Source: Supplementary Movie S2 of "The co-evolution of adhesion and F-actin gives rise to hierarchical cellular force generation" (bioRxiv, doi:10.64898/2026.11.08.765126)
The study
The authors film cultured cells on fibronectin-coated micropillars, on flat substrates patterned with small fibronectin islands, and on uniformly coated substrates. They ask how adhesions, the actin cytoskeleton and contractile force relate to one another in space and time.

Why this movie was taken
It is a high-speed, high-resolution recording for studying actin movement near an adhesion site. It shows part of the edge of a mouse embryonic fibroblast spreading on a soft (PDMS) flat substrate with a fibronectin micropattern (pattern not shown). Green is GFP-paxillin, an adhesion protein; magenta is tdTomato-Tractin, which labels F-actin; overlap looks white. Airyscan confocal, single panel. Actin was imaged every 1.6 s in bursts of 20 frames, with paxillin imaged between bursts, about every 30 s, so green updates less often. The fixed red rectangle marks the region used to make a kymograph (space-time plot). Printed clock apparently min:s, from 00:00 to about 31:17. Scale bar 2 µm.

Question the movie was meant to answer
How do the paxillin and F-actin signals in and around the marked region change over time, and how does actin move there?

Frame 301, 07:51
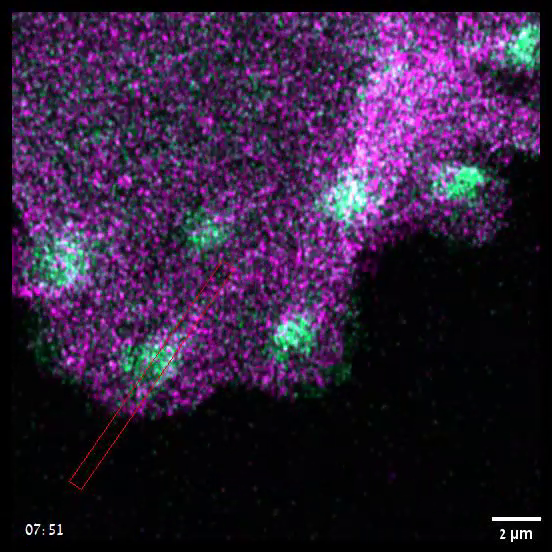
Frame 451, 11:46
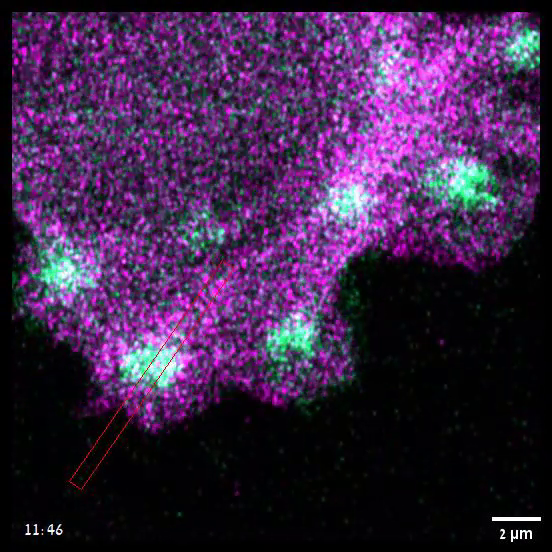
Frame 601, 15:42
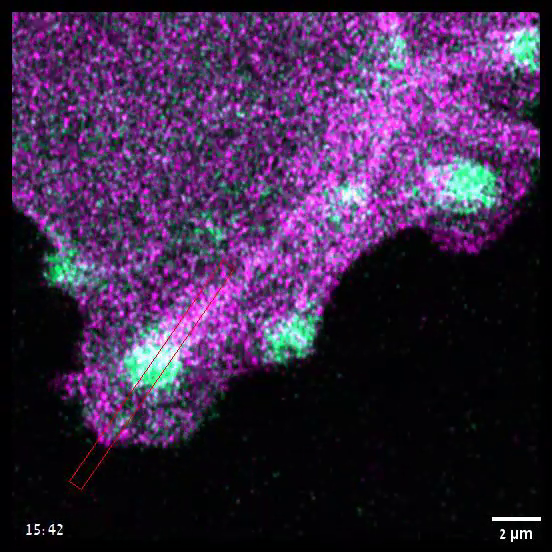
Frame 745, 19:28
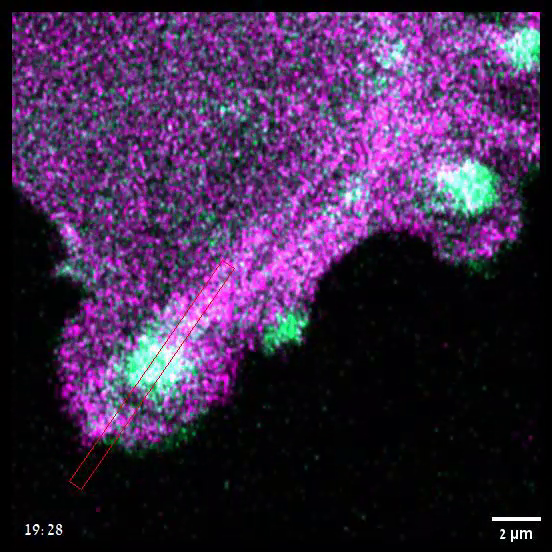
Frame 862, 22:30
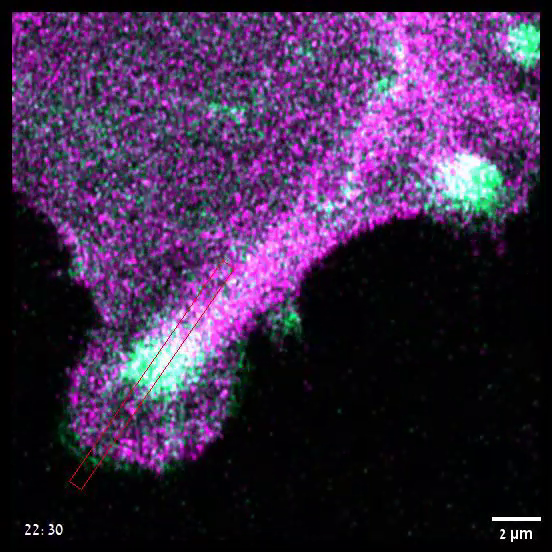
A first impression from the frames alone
The older adhesion fades as an actin cable comes to run through it from both sides. Early on, this is the brightest anchor and has an actin band only on its cell-body side. As actin connects it to the front adhesions (about frame 377 onward) and the cable forms across it (frames 548-719), its paxillin shrinks to fragments although actin over it stays dense. Inference: when pulled from both directions, its net traction may fall because tension bypasses it to the outer anchor. That would make net force, not local actin density, the retention signal. Programmed inner-adhesion turnover is an alternative.

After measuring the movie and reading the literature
Old cell anchor fades beneath a new cable
In one spreading mouse cell an older anchor point loses most of its paxillin while a new actin cable forms across it, but it is already fading before the cable is continuous, and the only other strong old anchor fades sooner with no cable, so the movie does not show that the cable is the cause.

As a fibroblast spreads it sets new anchors ahead of old ones, and old ones often dissolve. The first reader saw one dissolve while an actin cable came to run through it, and proposed that being pulled from both sides lowers its net load and so removes its paxillin. The tests that would decide this, force on the anchor or a cut in the outer cable, cannot be run on this recording.

The fading is real, in one adhesion of one cell. Paxillin above its surroundings falls from about 143 to 25 display units while cytoplasmic paxillin and two front adhesions rise. The remnant is fragmented and for a time drawn out near the cable direction, though a cable-free adhesion's remnant elongates too, in another direction.

The order of events is mixed. A tenth is lost by about 6 min, when actin on the edge side has reached at most about 0.6 of that on the body side. But the 75% level (10.5-13 min) coincides with near-equal actin (0.8 at 11-13 min), and the steepest loss follows it. Saturation hides part of the early decline. Total actin over the site stays high because the cable covers it; the island's own excess shrinks. About half of that early excess was paxillin leaking into the red channel, and the corrected link between the two is modest (rho 0.55), in the direction of the authors' Eq. 1 but weak evidence for it.

The same field holds a comparison. Of the two strong old adhesions, both fade and one is crossed by the cable; the other, about 6 µm away, fades earlier (half at about 9 against 16 min). So the cable is not needed for fading in this cell. A weak island with dense actin on both sides keeps its paxillin, so actin on both sides was not enough there. Neither strong adhesion's birth is seen, so ages cannot be matched. In the reader's favour, weak actin beside the cable-free adhesion also becomes even around its loss. A version based on evenness of actin, not on a cable, survives as conjecture from two adhesions, and cause and effect may be reversed.

The premise has precedent. The source supplement says that newer outer adhesions typically counteract the force of an earlier one and excludes such events. A Drosophila study, the nearest I opened, describes front adhesions becoming internal to a growing stress fibre under probably more balanced pull. I found no paper showing that a crossing cable removes an inner adhesion; the searches covered open titles and abstracts only, and this movie does not show it. The likeliest reading is turnover of inner adhesions, with a cable forming over one of them.

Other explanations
1. Net force falls because actin pulls from both sides. As the reader put it, with the crossing cable as cause: about 10%; as one contributor through evened-out actin at either adhesion: about 20%. For: loss quickens as actin evens out; half-loss follows the 0.8 ratio by some 2-4 min in 2 of 2 (target 15.7 v. 11.5; inner1 9.4 v. 7.3); the authors say newer outer adhesions typically counteract an inner one's force. Against: inner1 has no cable; both start to fade earlier; upper island keeps paxillin with dense actin on both sides (1 of 1, but always weak); evened actin may be a result of losing body-side actin; lagged correlations with actin on either side are 0-0.2.
2. Competition for a limited pool: about 10%. For: marked and right rise as four others fall. Against: cytoplasmic paxillin rises; left and front2 lose their edge.
3. Remodelling of the remnant into a streak along the cable, in addition to fading: about 30%. For: axis ratio to 2.0 near the cable angle. Against: paxillin signal in the cable away from islands also rises, to 34 above cytoplasm, and inner1's remnant also elongates (1.5, about 0-175°) without a cable.
4. Bleaching or drift: under 3%. Display saturation and 14-18% green-to-red leak are real but only affect the start and the actin-excess value.

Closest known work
Nearest opened: PMC8610420 (Drosophila follicle cells). Same: a new front adhesion and actomyosin segment turn the old front adhesion into an internal one, which 'likely experience[s] more balanced pulling forces'. Differs: in vivo; internal adhesions persist (stationary adhesions last 13 min on average) and typically go near the cell rear. What is left as new: one fibroblast case in which the inner adhesion fades while the cable forms across it, with no causal evidence. PMC12642665 (opened): retrograde flow with edge retraction relaxes stress-fibre contractility and triggers disassembly; same in lost load, no through-going cable. PMC6639384 (opened, passages only): protein dynamics depend on adhesion location and orientation; no cable crossing. Abstract only: PMC11217342, PMC4714978, PMC12494029.

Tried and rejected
Bleaching and drift (rejected). My earlier crosstalk figure of 2.8% covers red into green only; green into red is 14-18%, now corrected. Actin kymograph through the target: no clear streaks, no flow direction obtained, so no evidence on pulling from both sides. One-breakpoint fit found the end of fading (f941), not its onset. Lagged paxillin-actin differences: 0-0.3 at the target, 0.5-0.6 at inner1: no causal order at the target. Inner1's loss also accelerates (-0.065, -0.112, -0.177/min) without a cable, but with errors up to 0.05. Distance to nearest edge (target 1.2-3.7, inner1 2.2-6.3 µm) does not explain the target. Target shape after about f880 not used.

